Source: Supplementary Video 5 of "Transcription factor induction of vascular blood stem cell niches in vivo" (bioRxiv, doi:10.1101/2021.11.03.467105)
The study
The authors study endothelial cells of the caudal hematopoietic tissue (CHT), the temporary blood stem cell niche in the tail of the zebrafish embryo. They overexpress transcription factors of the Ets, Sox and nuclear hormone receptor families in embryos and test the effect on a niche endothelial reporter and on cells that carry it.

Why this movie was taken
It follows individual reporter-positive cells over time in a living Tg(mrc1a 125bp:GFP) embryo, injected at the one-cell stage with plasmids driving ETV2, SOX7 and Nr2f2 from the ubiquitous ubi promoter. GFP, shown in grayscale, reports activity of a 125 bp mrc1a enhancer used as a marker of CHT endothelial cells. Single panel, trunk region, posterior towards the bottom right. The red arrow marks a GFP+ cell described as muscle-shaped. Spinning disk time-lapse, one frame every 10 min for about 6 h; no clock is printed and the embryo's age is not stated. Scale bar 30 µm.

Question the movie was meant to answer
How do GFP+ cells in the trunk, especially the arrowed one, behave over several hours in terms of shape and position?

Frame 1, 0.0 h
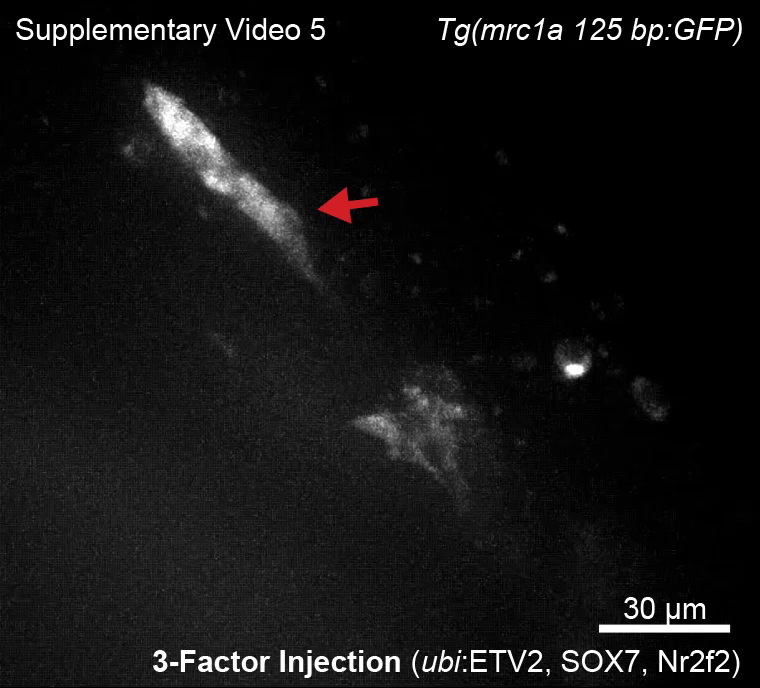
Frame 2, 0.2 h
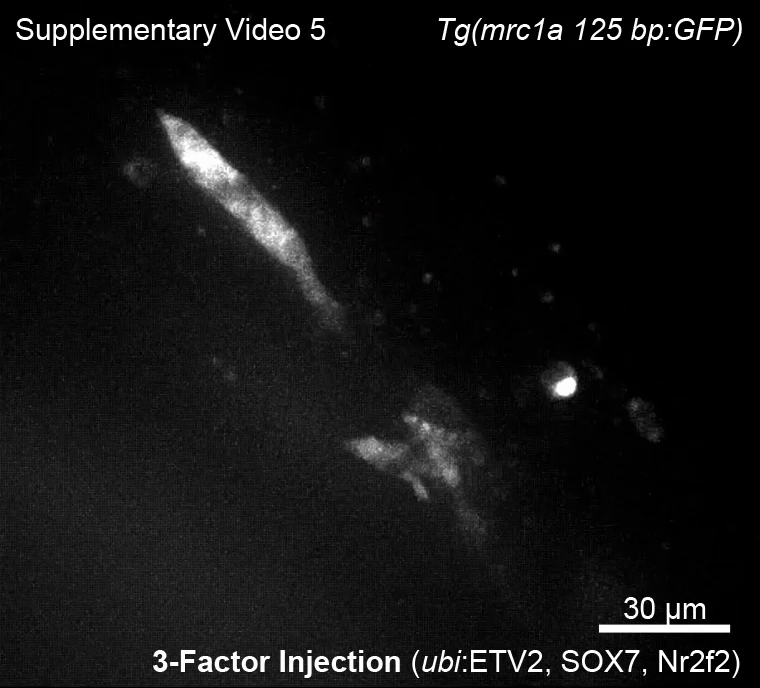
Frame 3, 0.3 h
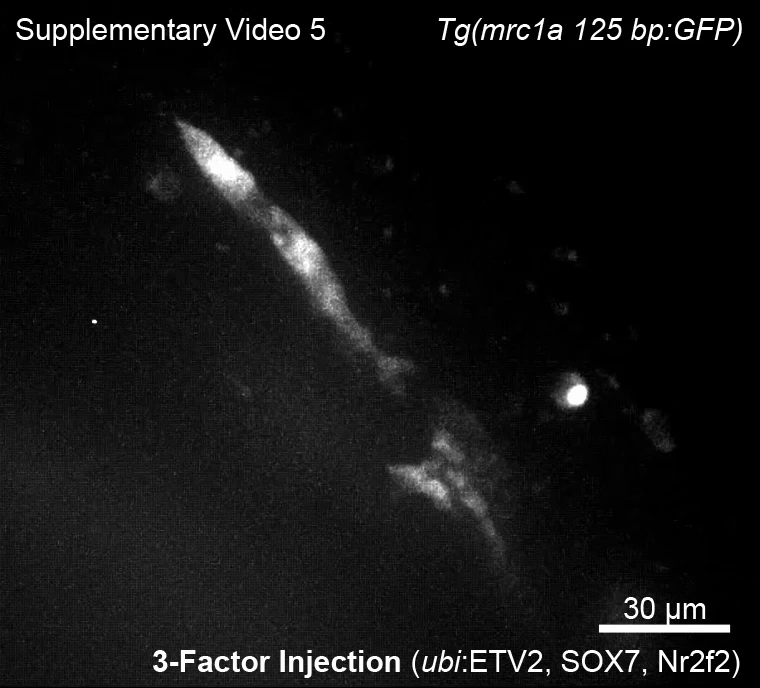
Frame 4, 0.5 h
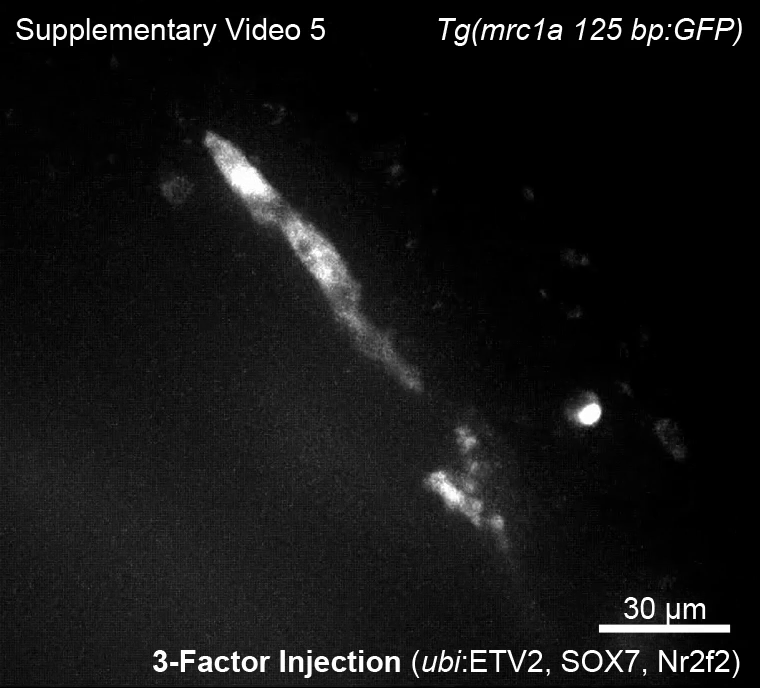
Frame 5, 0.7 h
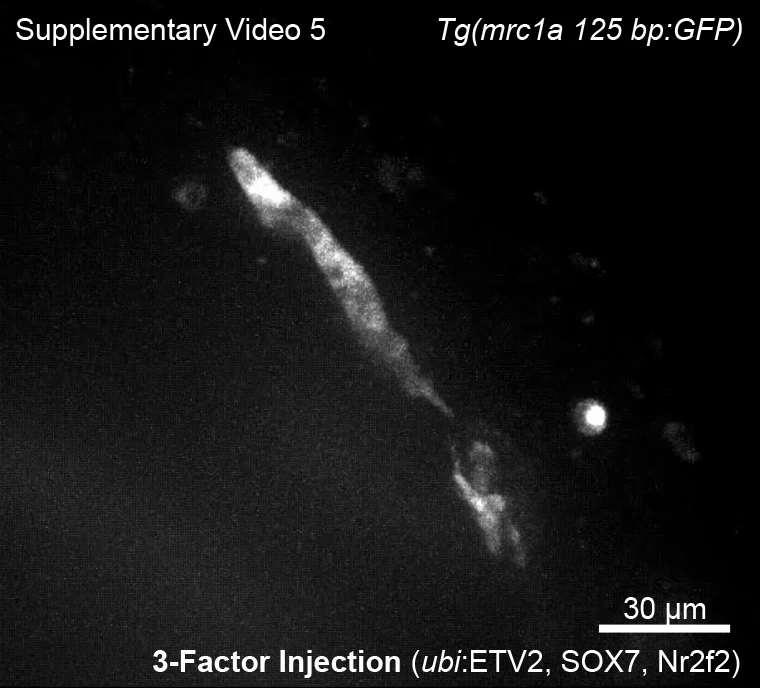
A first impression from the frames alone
One part of a muscle-shaped structure dies while the other becomes a small migrating cell: two cells, or one fibre dividing itself?. Seen: a single-outline spindle about 60-80 µm long thins at a waist. Its anterior part blebs from 1.5 h (frame 10), GFP falls almost to background between the parts at 1.8 h (frame 12), and a compact body about 30 µm long survives and keeps moving. The notes favour two abutting cells, but no frame resolves a membrane at the waist, and the waist is hidden at 1.3 h. Known: zebrafish fast fibres are multinucleate, and in salamander regeneration myofibres can fragment into smaller living cells using parts of the death machinery. Inference: a reprogrammed syncytial fibre could discard one end by local apoptosis and release a smaller migratory cell. That would be an unusual route out of muscle identity.

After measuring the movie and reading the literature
One muscle-like cell may die beside a neighbour
In one zebrafish embryo given three blood-vessel-inducing factors, the front part of what looks like a single muscle-shaped cell breaks up while the rear part survives and moves; two touching cells is the likelier reading and fits the authors' caption, but the movie cannot prove it.

What cannot be settled comes first. The movie carries no membrane, nuclear, lineage or death marker, so whether this was one cell or two, and whether either part was muscle, is untested. Two indirect tests also came out against a firm answer.

The event itself is seen, in one spindle. A GFP+ structure 58-79 µm long in frames 1-5 has a dim waist 18-25 µm behind its anterior end in 5 of 7 frames. From frame 10 the anterior part blebs, by frame 12 it is round debris, and the posterior part extends protrusions, shortens and stays bright to frame 36.

I had argued that a lasting brightness step at the waist means separate cytoplasms. The control fails: steps inside the posterior part are as large, 1.39-2.14 against 1.06-1.88 at the waist, and last as long. I had also argued that debris and survivor carry the GFP of the two earlier parts. That holds in only 1 of 4 post-bleb frames: the anterior share was 0.43-0.48 before, then 0.51, 0.42, 0.28 and 0.19 in frames 11-14. Moving the cut by 12 µm does not repair frame 13. The survivor side brightens by 26% between frames 12 and 14. Further, the bright zone passes the former waist in frames 9-10, and a dim tail joins debris and survivor in frames 13-15.

Two cells still seems likelier, at about 65%. Two lens-shaped bodies appear to overlap at the start, one other plainly separate GFP+ cell in the field breaks up in the same way, and the authors' arrow lies beside the posterior body while their caption calls the dying one 'a GFP+ cell'. One fibre shedding an end gets about 20%, and one mononucleate cell shedding its trailing part about 13%.

One of five other movies, Video 3, has one cell with a similar mixed fate and the same ambiguity. The other four show none in the frames sampled.

The caption already reports both the migration and the fragmentation. Figs 3-4 and Extended Data Figs 7-10 show no stills of this movie and no count of deaths. The nearest opened paper saw Etv2-converted fast fibres retract, extend processes and occasionally appear apoptotic. Newt myotube fragmentation is a lineage-traced relative in another setting. What is new is only the one-fibre reading, neither shown nor excluded.

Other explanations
(a) One syncytial fibre loses one end and the rest lives: about 20%. For: single outline, bright zone crossing the waist, dim bridge in frames 13-15, survivor brightening. Against: waist dip in 5 of 7 frames, two-lens look, nearby whole-cell death. Nuclei cannot be counted. (b) One mononucleate cell that sheds or tears off its trailing part: about 13%. For: dim tail to the debris. Against: the part lost held 43-48% of the GFP. (c) Focus, drift or display artefact: about 2%. The field drifts, but discrete debris forms and fades while neighbours stay visible. Phagocyte involvement is untestable here (no macrophage label).

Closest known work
Nearest: PMC3708712 (passages opened), Etv2 converting zebrafish fast muscle to endothelium: fibres retract, form large vacuoles, extend processes, and 'occasionally, GFP+ fibers began to morphologically change and then appeared to undergo apoptosis'. Differs: heat-shock Etv2 alone; the passages read report no fibre with one dying and one surviving end. PMC4765497 (passages opened), caspase-dependent fragmentation of newt and mouse myotubes with lineage tracing; differs in setting and has no endothelial conversion. PMC6858319 found in search, not opened. Left as new: only an untested reading of one spindle.

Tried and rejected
GFP diffusion across the waist: rejected, control steps inside the posterior part are as large and as lasting. GFP budget: matches at 1 of 4 post-bleb frames, so not used as proof. Edge sharpness: 10-90 lengths at the waist (about 4-6 µm) resemble a step inside the posterior part. Counting dark holes as nuclei: they change and may be vacuoles. Frame 9-10 boundary as the death line: predicts 0.60-0.66 of GFP lost, 0.42 lies anterior at frame 12, but later frames fit neither reading. Up to about 1,100 saturated pixels and hand-placed cuts limit all sums. The ring-cell landmark itself moves, so no displacement is given.

